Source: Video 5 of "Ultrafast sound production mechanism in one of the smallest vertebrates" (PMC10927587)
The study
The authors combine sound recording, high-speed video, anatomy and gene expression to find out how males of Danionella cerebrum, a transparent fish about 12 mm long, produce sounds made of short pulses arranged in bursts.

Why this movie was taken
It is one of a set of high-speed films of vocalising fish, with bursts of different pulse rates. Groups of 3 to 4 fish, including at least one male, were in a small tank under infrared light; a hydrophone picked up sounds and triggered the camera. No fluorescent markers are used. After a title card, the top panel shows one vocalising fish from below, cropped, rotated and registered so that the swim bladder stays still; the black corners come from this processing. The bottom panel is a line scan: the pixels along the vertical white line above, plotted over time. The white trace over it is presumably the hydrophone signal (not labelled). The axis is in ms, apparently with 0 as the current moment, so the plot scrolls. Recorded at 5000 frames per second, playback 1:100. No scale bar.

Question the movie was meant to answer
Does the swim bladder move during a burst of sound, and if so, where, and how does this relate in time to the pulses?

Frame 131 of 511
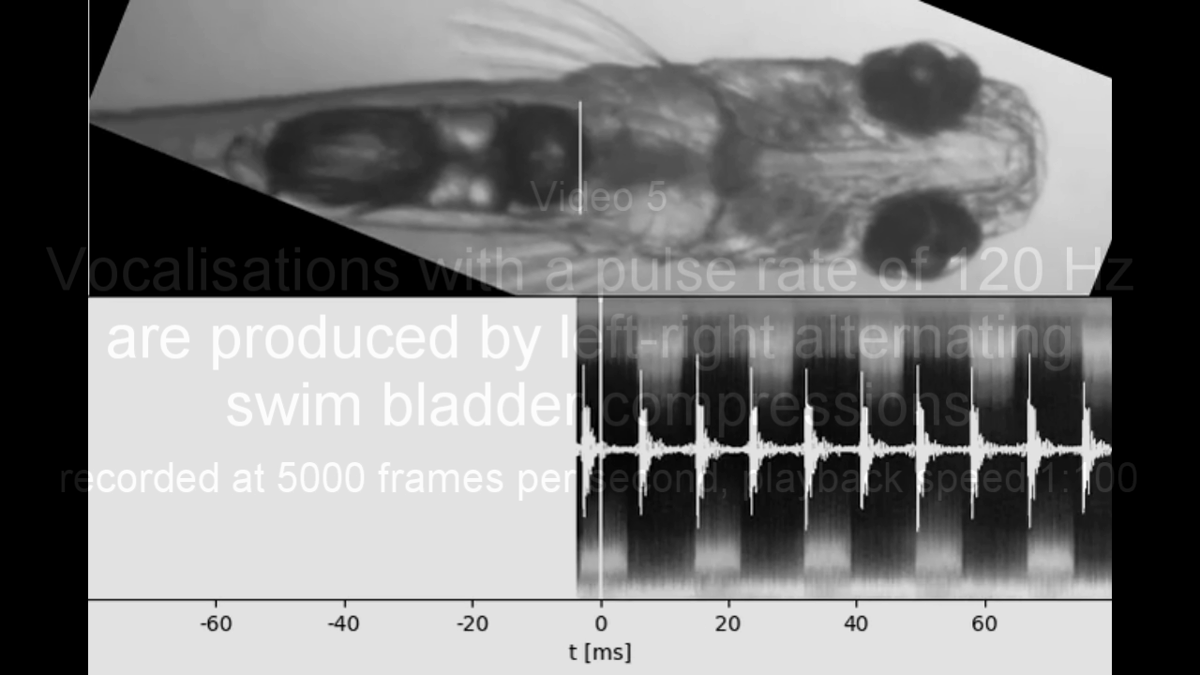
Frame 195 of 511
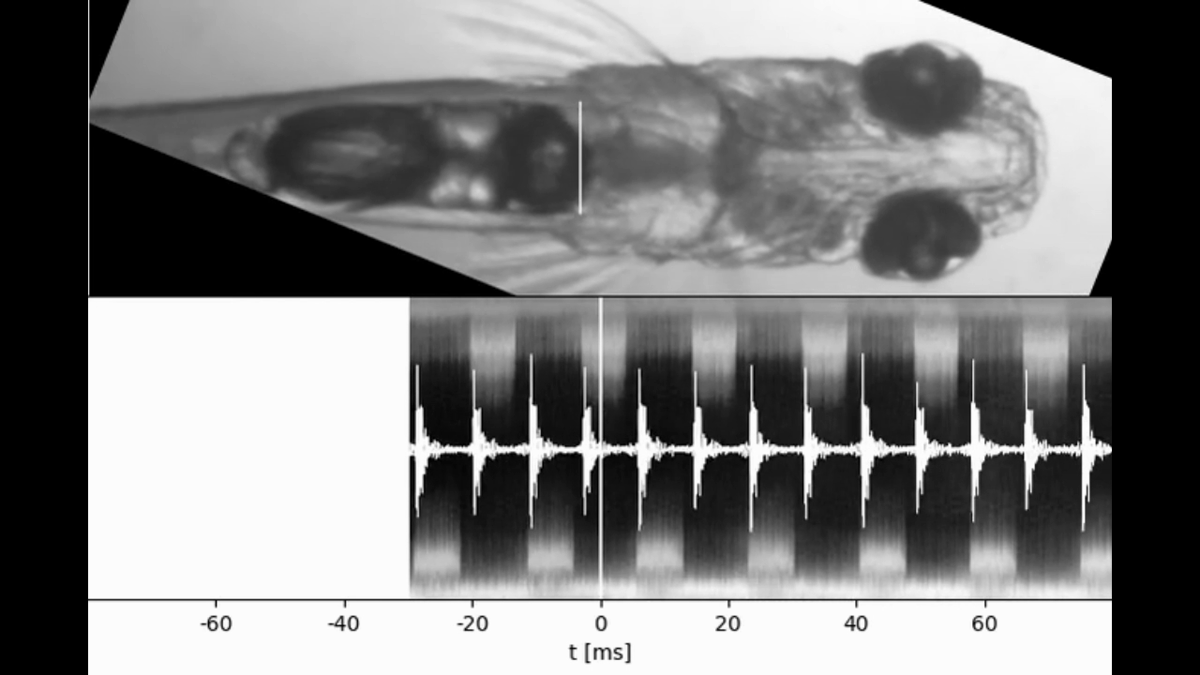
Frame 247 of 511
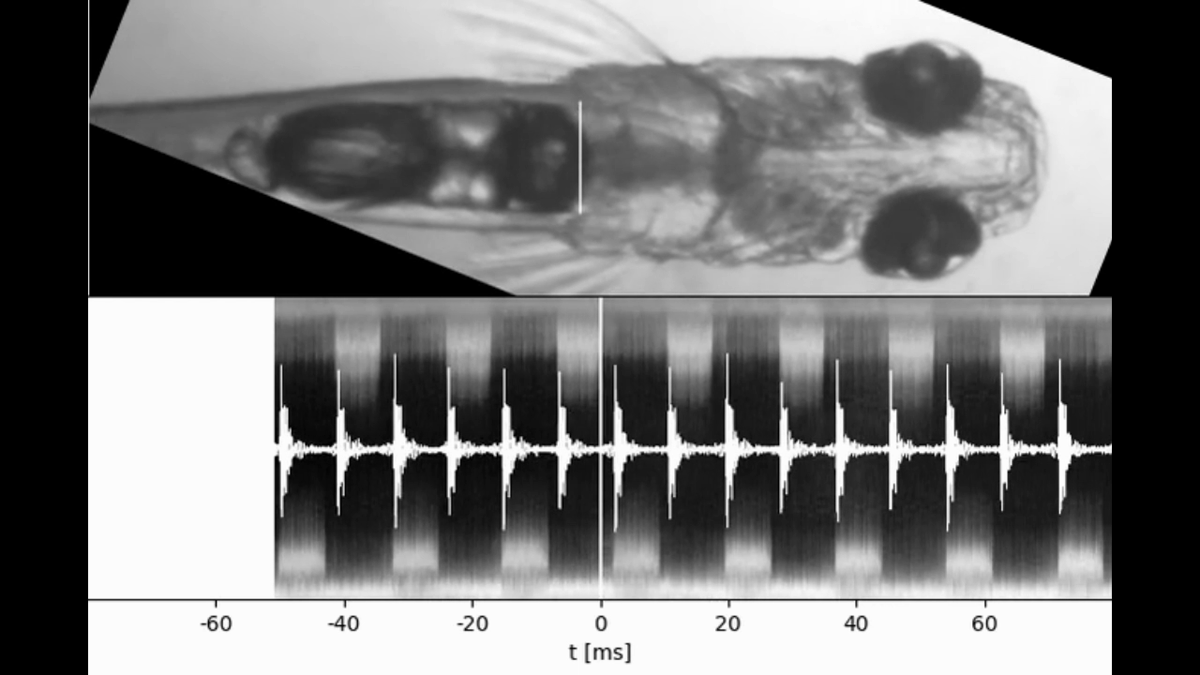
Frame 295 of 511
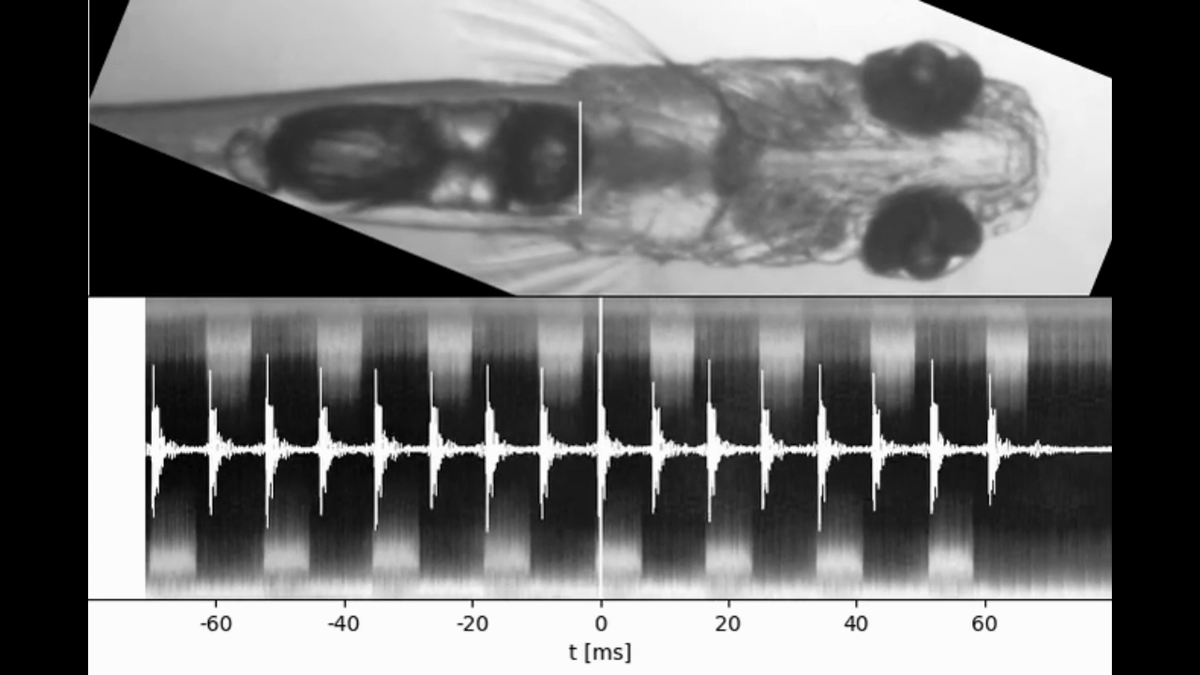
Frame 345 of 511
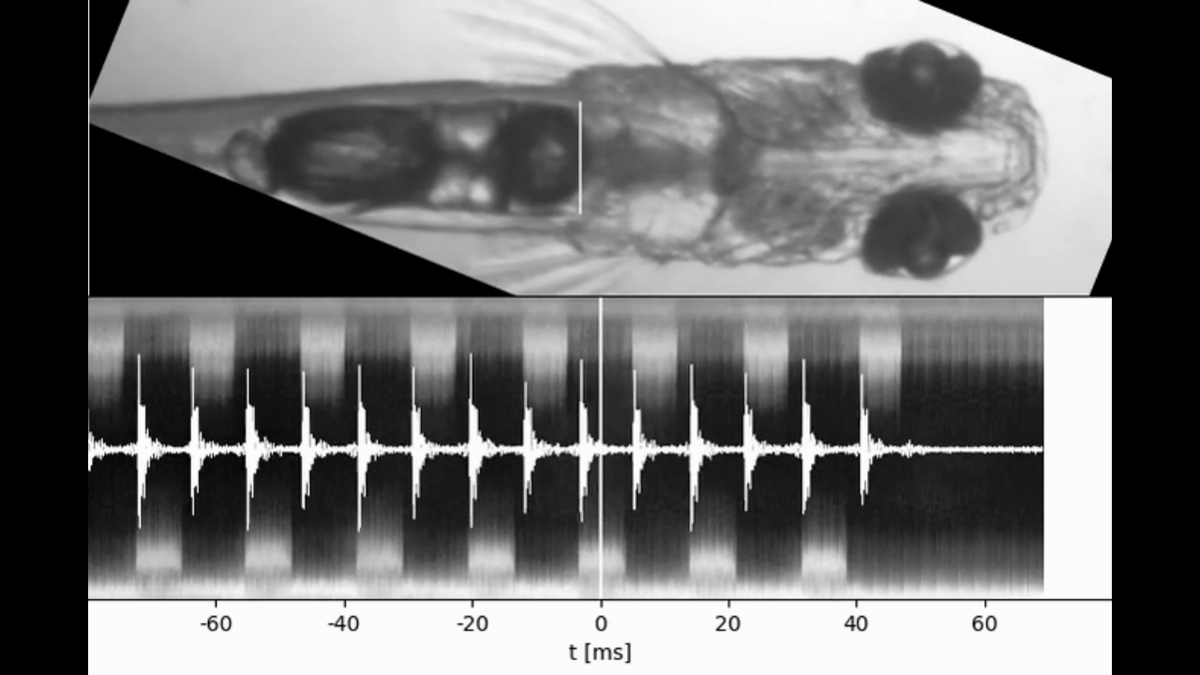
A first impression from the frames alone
Slow forward creep for about 6 ms precedes each sub-millisecond indentation. Per the notes, a dark structure beside the chamber shifts slowly toward the head before a hit, clearest on one flank, while the bladder edge barely moves. The edge then switches state within about 0.5 ms. The creep starts while the opposite flank is still held, and none appears before the beats missing at the end. This slow-then-sudden sequence suggests that muscle loads an elastic or latched element (rib and cartilage) that discharges onto the bladder, rather than a direct one-twitch-per-cycle sonic muscle. The movement is seen; its identity as muscle or rib and the energy storage are inferred.

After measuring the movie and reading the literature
Slow flank pull, sudden strike, then overrun
Before each of 14 measured clicks, tissue beside the fish's swim bladder slid slowly toward the head for about nine milliseconds; the bladder wall then snapped in within one or two displayed frames, and the tissue kept sliding for about two more milliseconds before it went back.

Males of Danionella cerebrum click by denting one side of the front swim bladder. Does something beside the bladder move slowly before each dent, and does that mean a catch-and-release device? Muscle activity, force and the identity of the moving edge cannot be tested in these movies, so the mechanism stays inferred.

The slow movement is real. In one burst of one fish, the edge beside the chamber crept headward before 14 of 14 strikes, at 0.55 +/- 0.10 px/ms, starting 9.4 ms before. The bladder edge made only 8% of its change in that time, then switched within one or two displayed frames. Head windows show no such ramp. The first reader's 6 ms is too short: loading starts once that flank has let go of its own dent, before the opposite flank strikes, and runs through the opposite hold.

The missing beats argue against elastic recovery. After the last release both flanks (2 of 2) stay flat. Each creep is therefore probably a commanded contraction (inference), though only one burst end was available.

The strike is not the end of the pull. In 14 of 14 strikes the edge moves on, peaking 2.0-2.8 ms later. The dent releases only after the edge has returned 4.4 px behind its strike position, 14 of 14. My first figure, a doubling of speed after the strike, included the strike step. Without it the rise is 0.55 to 0.81 px/ms in 11 of 14, so loss of load is only one possible cause.

Other movies partly agree. S2 repeats creep and overrun in 3 of 3 strikes. S3 shows the creep on one flank (2 of 2), hardly on the other, and a later peak in 4 of 4. S6 speaks against a general overrun: 5 of 8, against 3 of 8 on the silent flank, and its creep is weak. S7 was too coarse and S8 was not tracked.

The core idea is already in the source paper: the rib moves headward before the pulse, tension builds, the cartilage slips and strikes, and direct muscle drive is rejected. For this movie the paper plots only the bladder line scan. It says the rib stopped at the pulse, and, for S7, that the pulse is at the peak of the motion. S7's dents lag its drawn pulses by about 2 ms, so that timing is uncertain. Load-then-rebound sound organs are known in carapids and pearl perch.

What is left as new is timing: overlapping loading, movement past the strike, and two switching positions, in a structure whose identity is not proven.

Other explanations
1. Direct one-twitch drive of the wall, about 5%. Against: creep and wall have different time courses (14 of 14); the paper's strike is faster than known muscle.

2. Passive elastic recovery after the flank's own release, about 5%. Against: flat after the last release, 2 of 2 flanks. Only one burst end was available.

3. Drift, registration or whole-body bending, about 5%. Against: head controls, S2 control slope 0.00 in 3 of 3, S3 control -0.01 to 0.05 px/ms.

4. Bistable snap-through of rib, cartilage and bladder rather than a slipping hook. Fits the two switch positions equally well; not separable here.

5. For the run-on only: continued muscle shortening at its own pace, a second muscle part (the muscle has three parts), or tissue pushed by the dent, rather than unloading. About 50% together, because the speed-up is inconsistent (11 of 14).

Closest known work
PMC10927587 (opened, source): same organ, slow rib pull, sudden strike and catch-and-release model. What is left: the time course, and that the flank edge moves on past the strike, where the paper says the rib stops.

PMC3251524 (opened by passages): in pearl perch a fast muscle, and in carapids a slow muscle, stretches the swim bladder, which snaps back and sounds. Same: load first, sound on rebound. Differs: the bladder itself is stretched, with no cartilage striker.

PMC9434652 (not opened; opening of abstract only): general model of latch-mediated spring systems.

PMC3538643 (not opened; search result only): Ophidion rochei sonic apparatus. Searches on Danionella gave no later kinematic study in open PubMed Central.

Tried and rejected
'About twice the speed after the strike': withdrawn. Excluding the strike frame it is 0.81 against 0.55 px/ms, 11 of 14.
S6 first-pass windows included the drawn white line and gave a sawtooth; redone off the line. S6 overrun: not above the silent flank.
S7 rib: below ~1 px, so 'stops at the pulse' was not tested there.
Window U90deep overlapped the bladder edge and was noisy.
No micrometre speeds: no scale bar.

